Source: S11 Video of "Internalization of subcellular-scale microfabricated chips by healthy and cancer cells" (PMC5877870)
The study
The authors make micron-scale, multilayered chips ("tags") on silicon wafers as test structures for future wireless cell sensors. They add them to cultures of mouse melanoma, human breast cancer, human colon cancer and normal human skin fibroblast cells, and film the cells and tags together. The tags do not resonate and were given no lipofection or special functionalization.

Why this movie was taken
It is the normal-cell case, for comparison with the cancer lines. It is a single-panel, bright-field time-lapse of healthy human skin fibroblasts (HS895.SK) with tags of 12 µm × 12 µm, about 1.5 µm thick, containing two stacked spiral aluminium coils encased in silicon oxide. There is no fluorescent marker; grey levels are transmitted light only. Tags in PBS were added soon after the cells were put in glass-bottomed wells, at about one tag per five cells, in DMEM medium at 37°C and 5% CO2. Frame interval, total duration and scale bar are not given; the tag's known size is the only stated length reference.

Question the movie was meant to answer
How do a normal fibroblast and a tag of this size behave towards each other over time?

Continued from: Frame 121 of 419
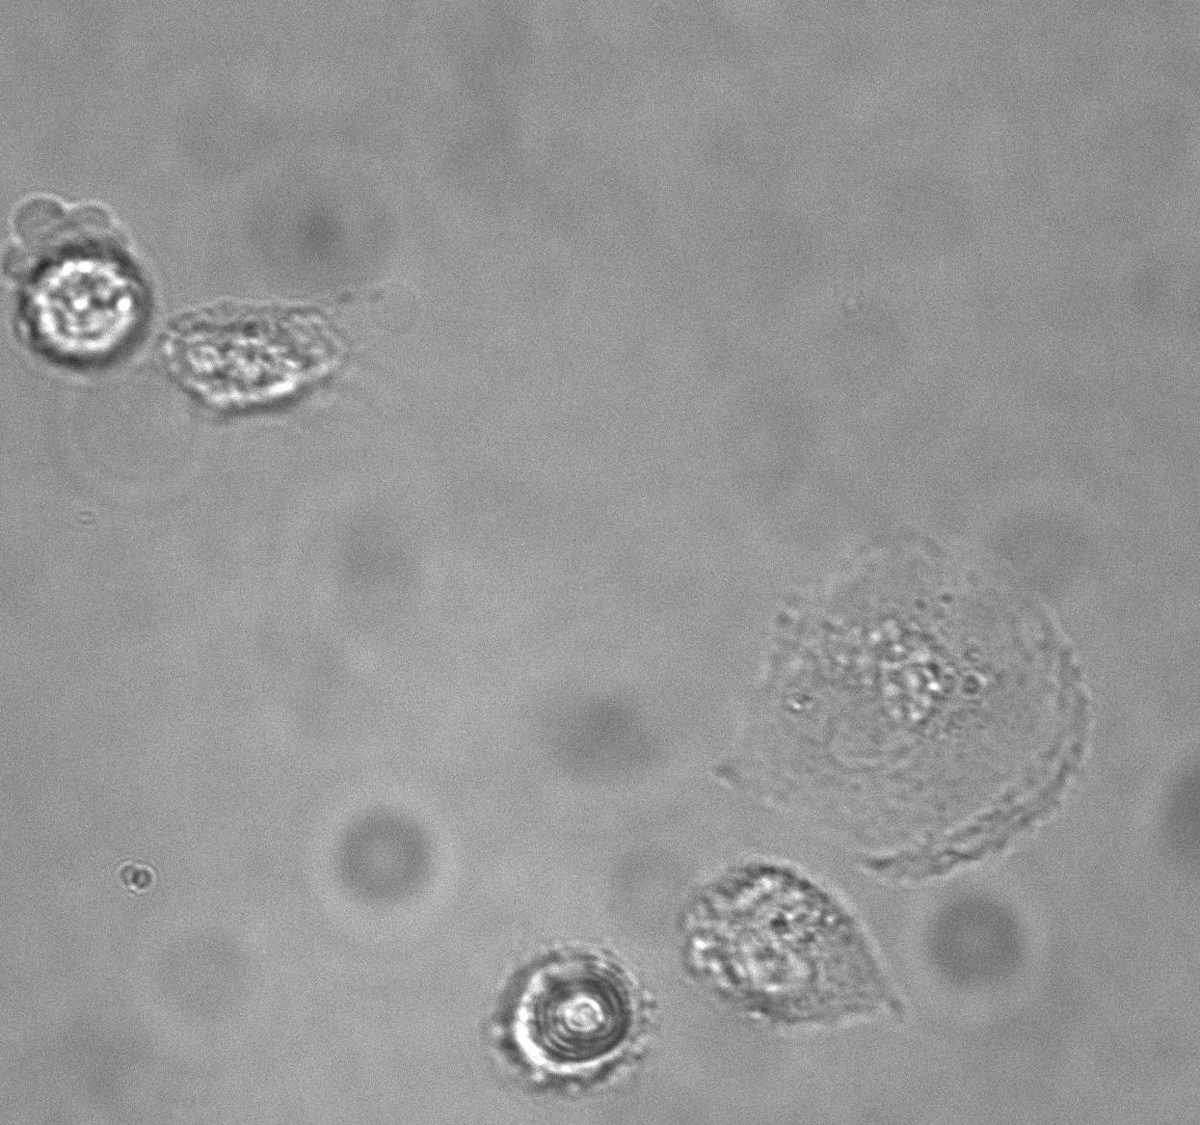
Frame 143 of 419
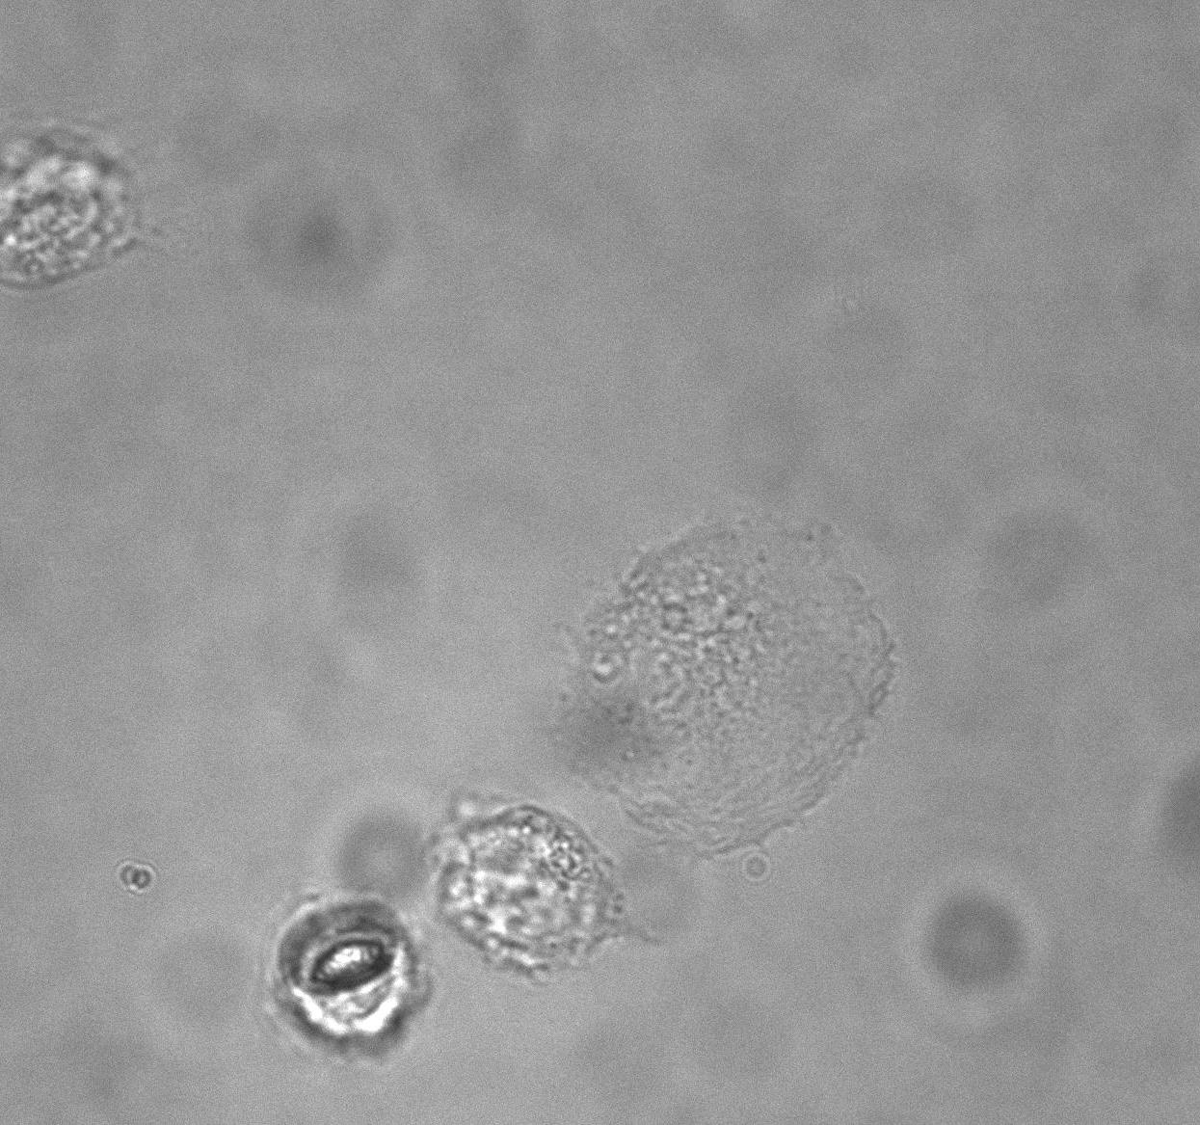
The tagged fibroblast is tipping its plate upright as it rounds: the coils stayed broad until late, then narrowed to a steep ellipse while the tag stayed with a compact, rounded cell. Cortical contraction or cell thickening could rotate it. The cell outline surrounds the visible coils, which suits partial enclosure, but a tag standing on the cell would look alike.

The jump that carries every cell about 24 µm the same way in a single frame is almost certainly a stage shift: spread, rounded and spindle cells keep their arrangement, and the isolated cell leaves view. Only motion between the cells counts across that step. The blurred rings that did not move lie on the optics and cannot report drift. The small speck that earlier lay beside the tag had rotated and then left, so it was in the dish and remains a fair reference for the first frames.

The largest cell ruffled throughout, then rounded and lost its corner; its weaker ruffles may partly reflect focus. The smallest keeps a ragged margin and shorter tail. The spindle has broadened, probably spreading.

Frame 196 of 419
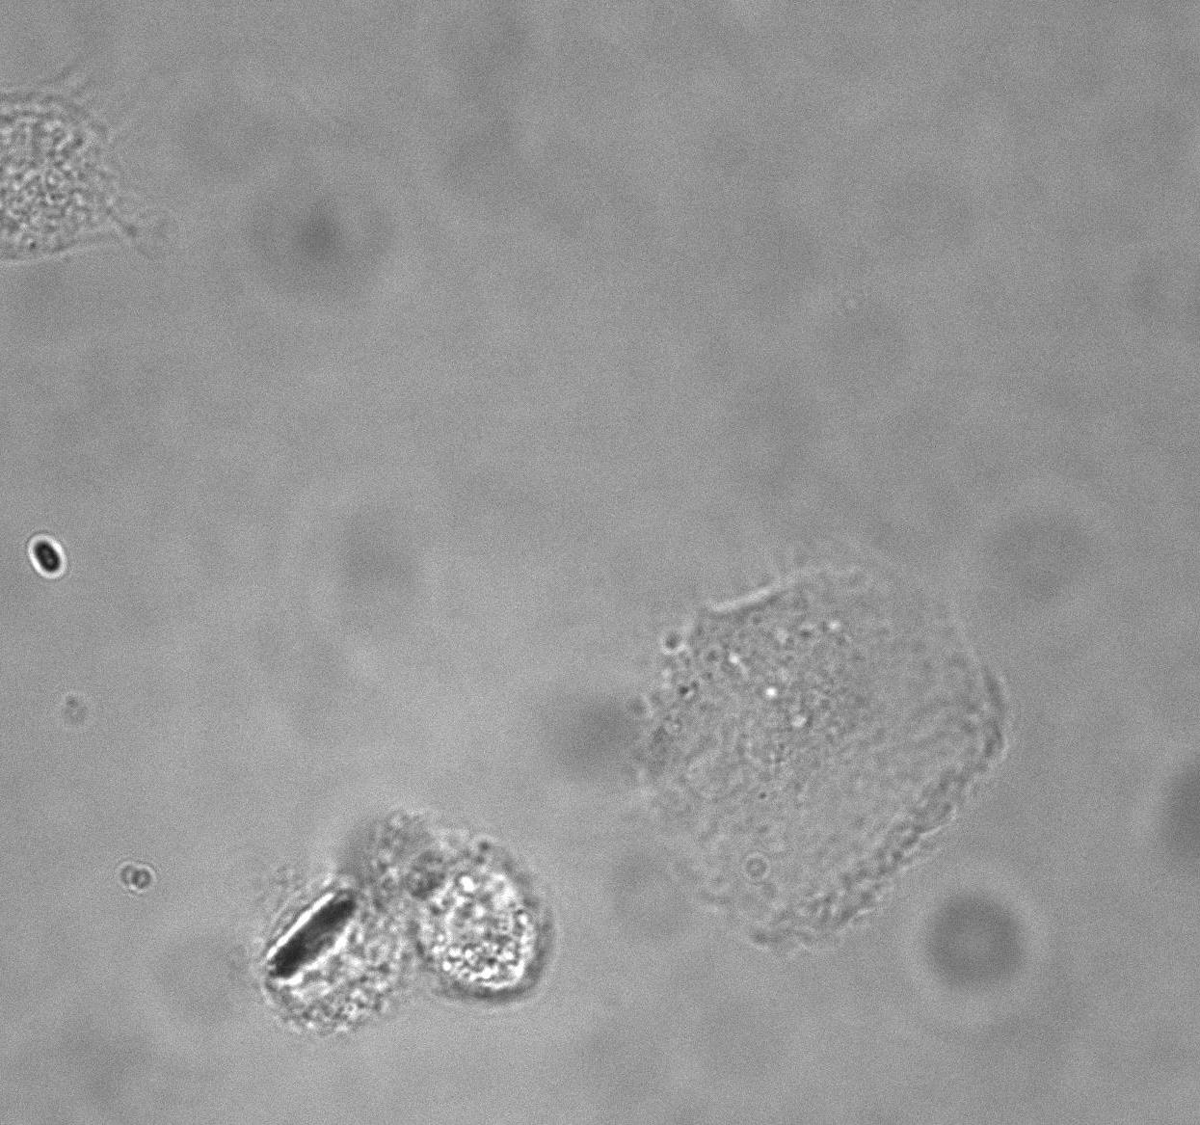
The tagged fibroblast stayed contracted for most of this interval, then abruptly relaxed and began to spread again around its plate. It turned the plate edge-on early and held it there inside its rounded outline, with a crescent about 2 µm deep closing over the plate's outer face, bounded by the same refractile rim as the cell body. Cell on both faces of an upright plate favours a deep cup or enclosure, although a plate standing on a round cell could look similar. Late on, a granular cap appeared briefly on the outer face, the bright rim was lost, the body became low and granular, and the plate swung about 20° in plane. Reduced cortical tension with new adhesion would explain this. The plate now lies at the cell's edge with only a thin sliver over its outer face, so lasting closure remains unproven.

The smallest cell lost its tail and repeatedly rounded and loosened, so its front-to-rear polarity had not settled. For a while it resolved into a bright round body and a paler granular lobe, so the granular body that joined it may have kept its own identity. That lobe now touches or overlaps the tagged cell.

The largest cell crawled away, its ruffled front advancing about 12 µm and its rear about half that, probably by front actin assembly with slower rear release. The spindle has flattened and shows thin spikes.

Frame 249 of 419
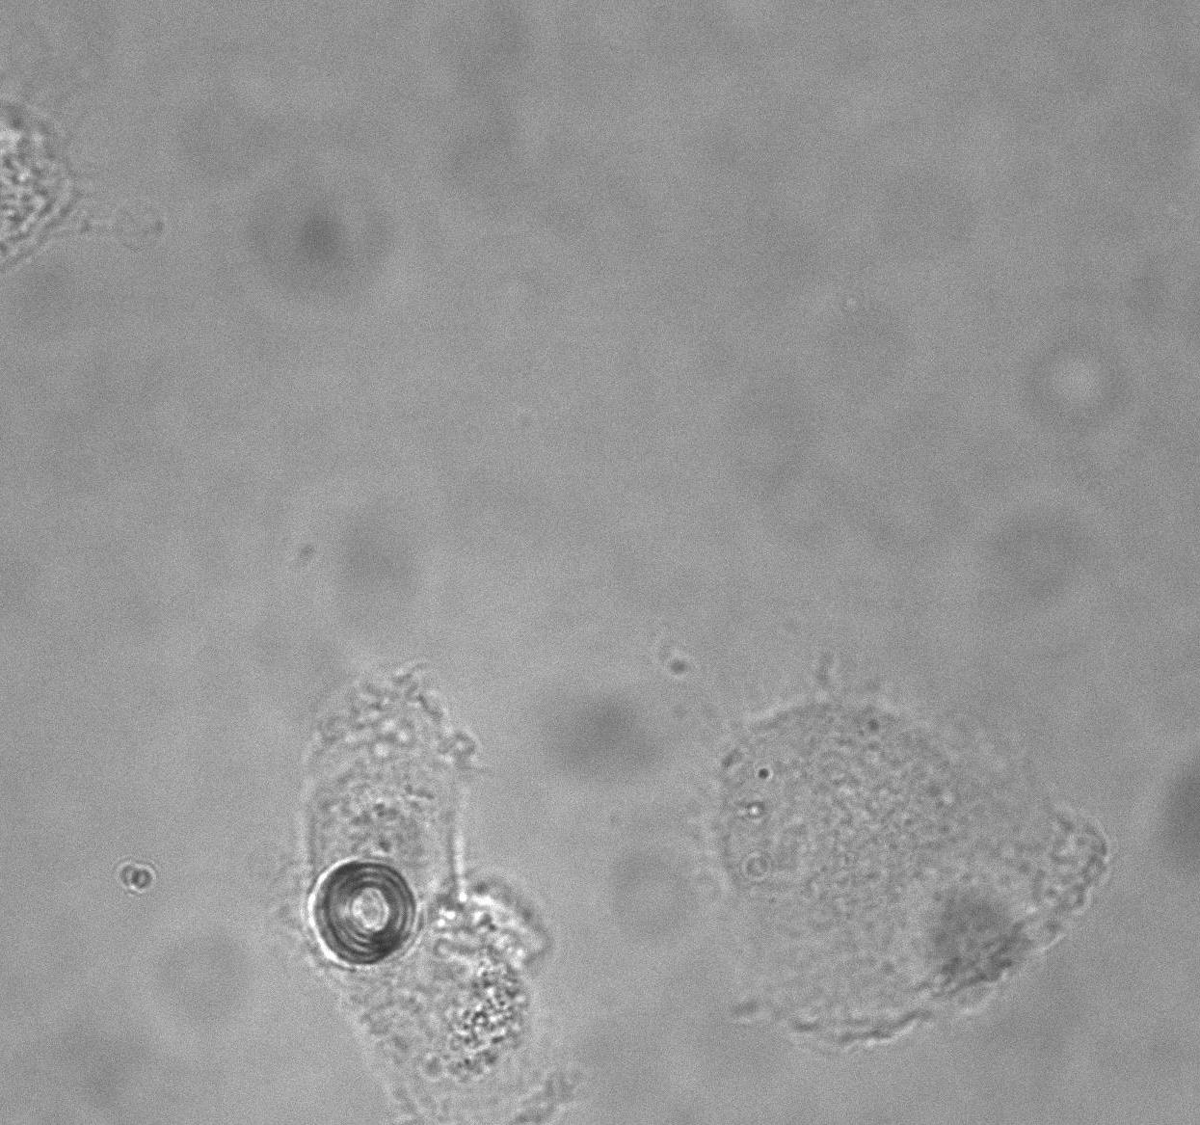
The tagged fibroblast has re-rounded beneath its neighbour, sent out a new front and then laid its plate flat. First the smallest cell pressed against it as a bright, thick body, and the tagged cell's outline tightened around the upright plate. A thin lobe then pushed out on the side away from the neighbour. Only after that lobe was established did the plate swing from edge-on to face-on, within about six frames, while the neighbour was still thick and bright. A push from the neighbour, or the pull of the tagged cell's own spreading on a bonded plate, could tip it; the neighbour flattened later, so its thinning did not.

The lobe became a ruffled front that advanced about 16 µm, while the plate moved only about 6 µm, so carrying it does not prevent spreading. One straight, taut flank suggests tensioned actin bundles. A thin margin borders the plate, but face-on overlap cannot show enclosure, and the overlapping neighbour complicates any reading of it. The neighbour then flattened quickly into a granular sheet spreading the opposite way, with a paler round granular lobe still beside it.

The largest cell pushed out a narrow ruffled prow and drew in its rear, leaving beaded remnants, probably retraction fibres. The spindle's body moved in and out around a nearly fixed tip, supporting anchorage there.

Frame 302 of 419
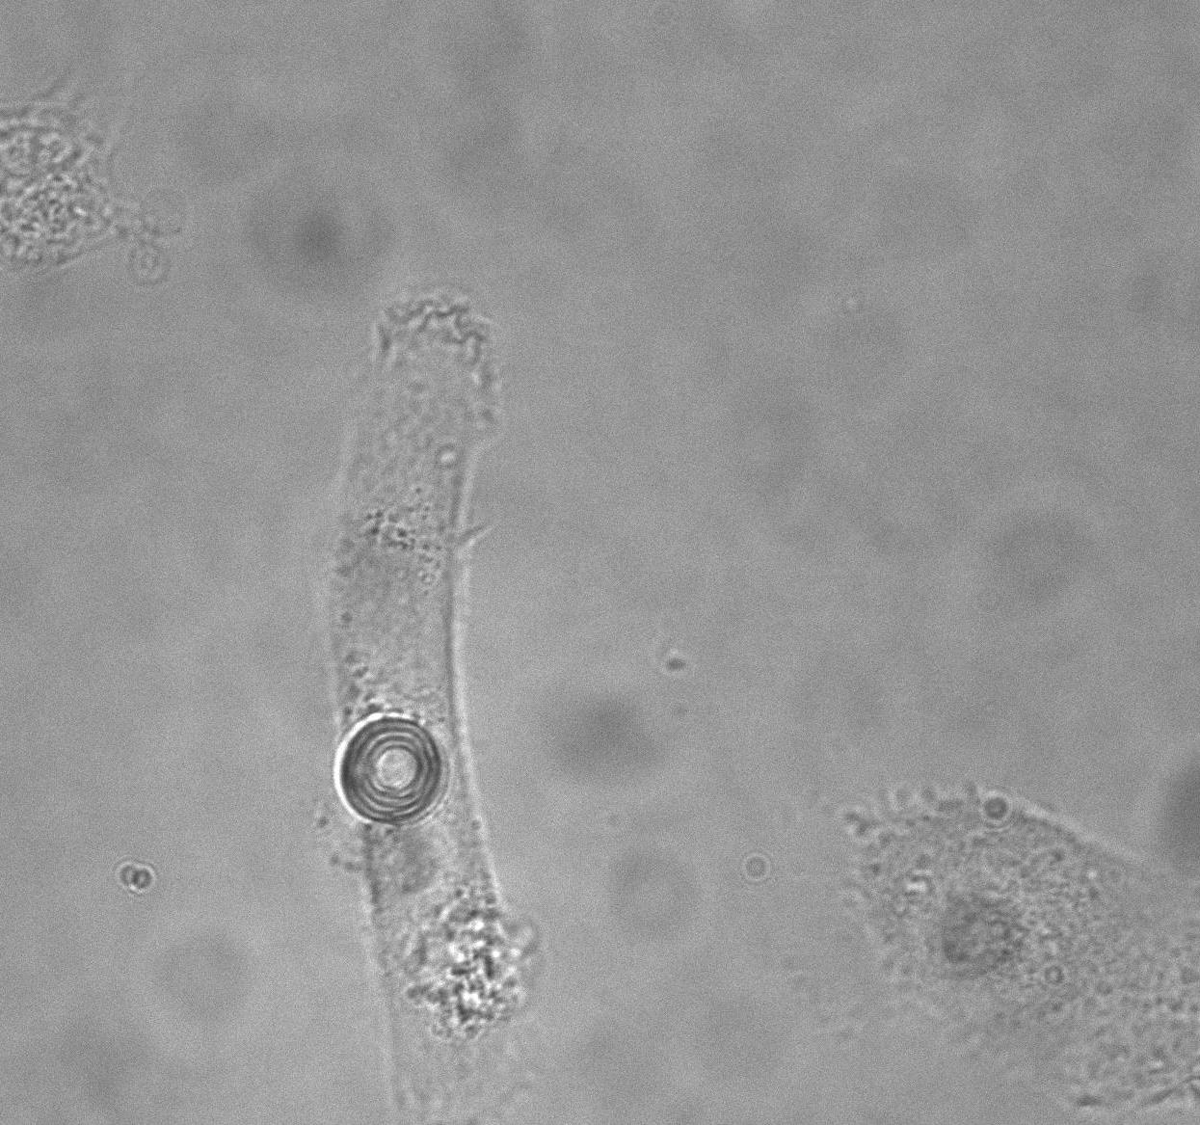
The tagged fibroblast has become the long, strongly polarised front of a migrating column that carries the plate. Its ruffled front advanced in every phase, about 40 µm in all and fastest late. Its smooth, gently curved flanks suggest actin assembly concentrated at that front, with contractile bundles holding the sides in between adhesions. A pale oval between the front granules and the plate is probably its nucleus. The tag advanced about 15 µm, hardly moving mid-interval and then faster near the end. Uneven drag, or retrograde surface flow opposing the body's advance, could explain this lag. It stays face-on within or on the cell, with no sign that it stops elongation, but overlap still cannot prove uptake.

Behind the plate lies the sheet that the smallest cell spread, and the column's flanks now run continuously past it, with no clear border. The two cells may be tightly overlapped in tandem, or fused, with the plate near their junction; a single cell with a tail is less likely, because the neighbour was not seen to leave. The granular mass on one flank condensed and brightened, perhaps the rounded granular lobe carried along.

The largest cell drew in its rear by about 14 µm as its front left view, suggesting rear adhesions released. The spindle spread further, with thin spikes and a stalk bearing clear blebs.

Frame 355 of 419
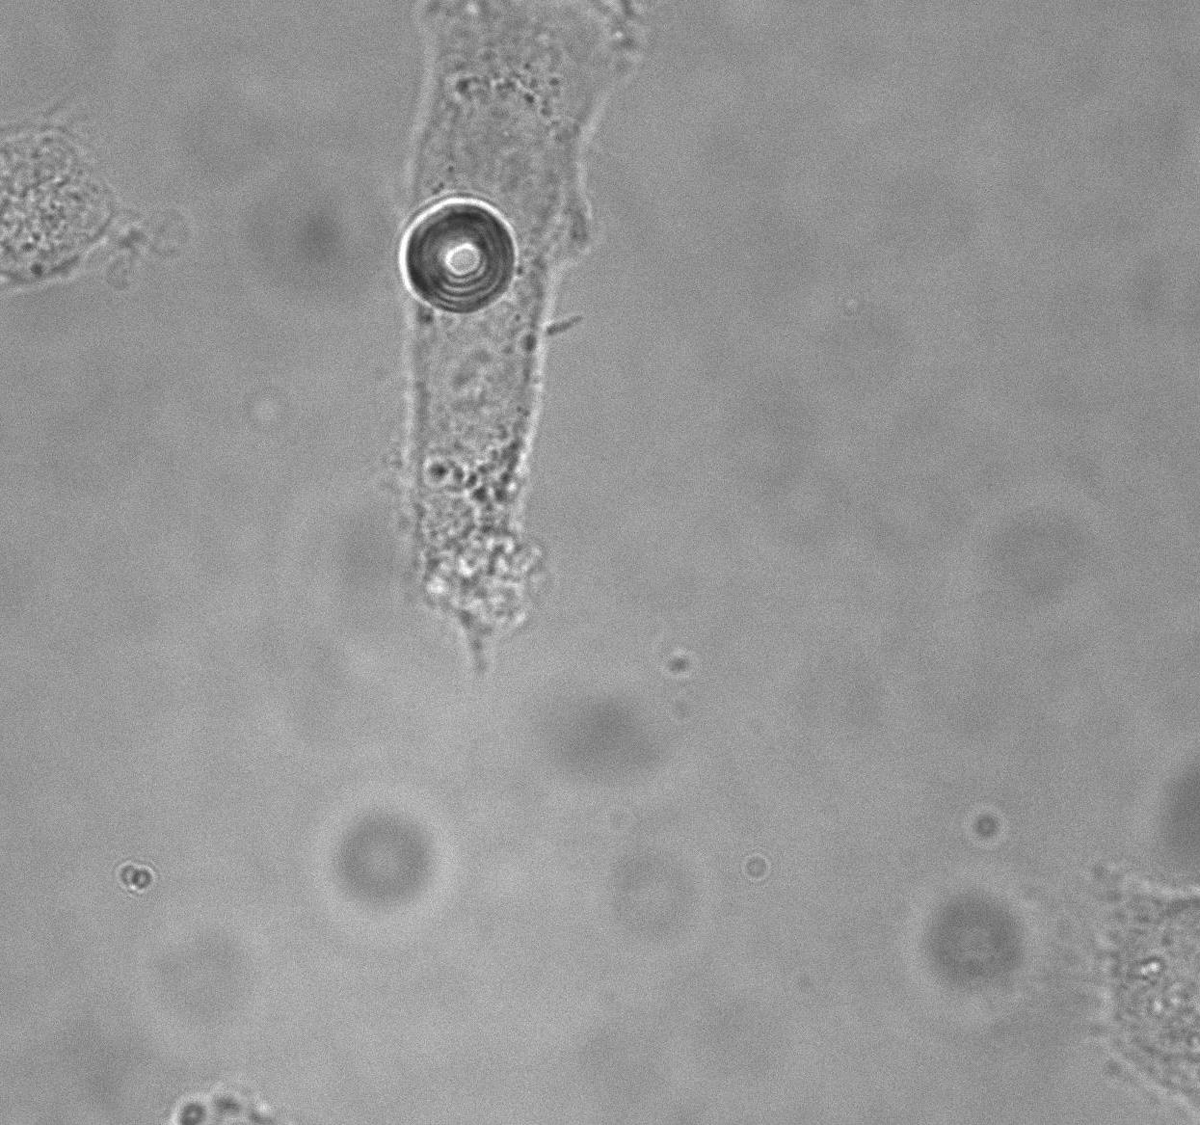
The column holding the plate now moves as one crawling unit, advancing its front, carrying the plate forward and finally pulling in its rear. The ruffled front advanced steadily by about 34 µm until it left view, while the broad trailing sheet narrowed to a thin tail. The tail's tip stayed almost fixed at first, then retracted about 40 µm late on, most of it within a few frames as the rear body surged forward, probably as actomyosin tension broke the last adhesions.

The plate moved about 55 µm, slowing briefly, and gained on both the front and the granules ahead of it. That weakens the retrograde-flow explanation and suits a plate held with the central cell body, inside or firmly bonded. The flank bows around its rim, but uptake remains unproven. Behind the plate a mottled oval, probably a second nucleus, now sits just ahead of the rear granules, while the paler oval persists in front of the plate. This supports two cells in tandem or a fused pair, so the retracting tail may belong to the smallest cell rather than the tagged one. The granular mass travelled with the rear, so it is part of it or firmly attached.

The tag-free largest cell also withdrew its rear, by roughly 25–30 µm and mostly late. The spindle stayed in place.

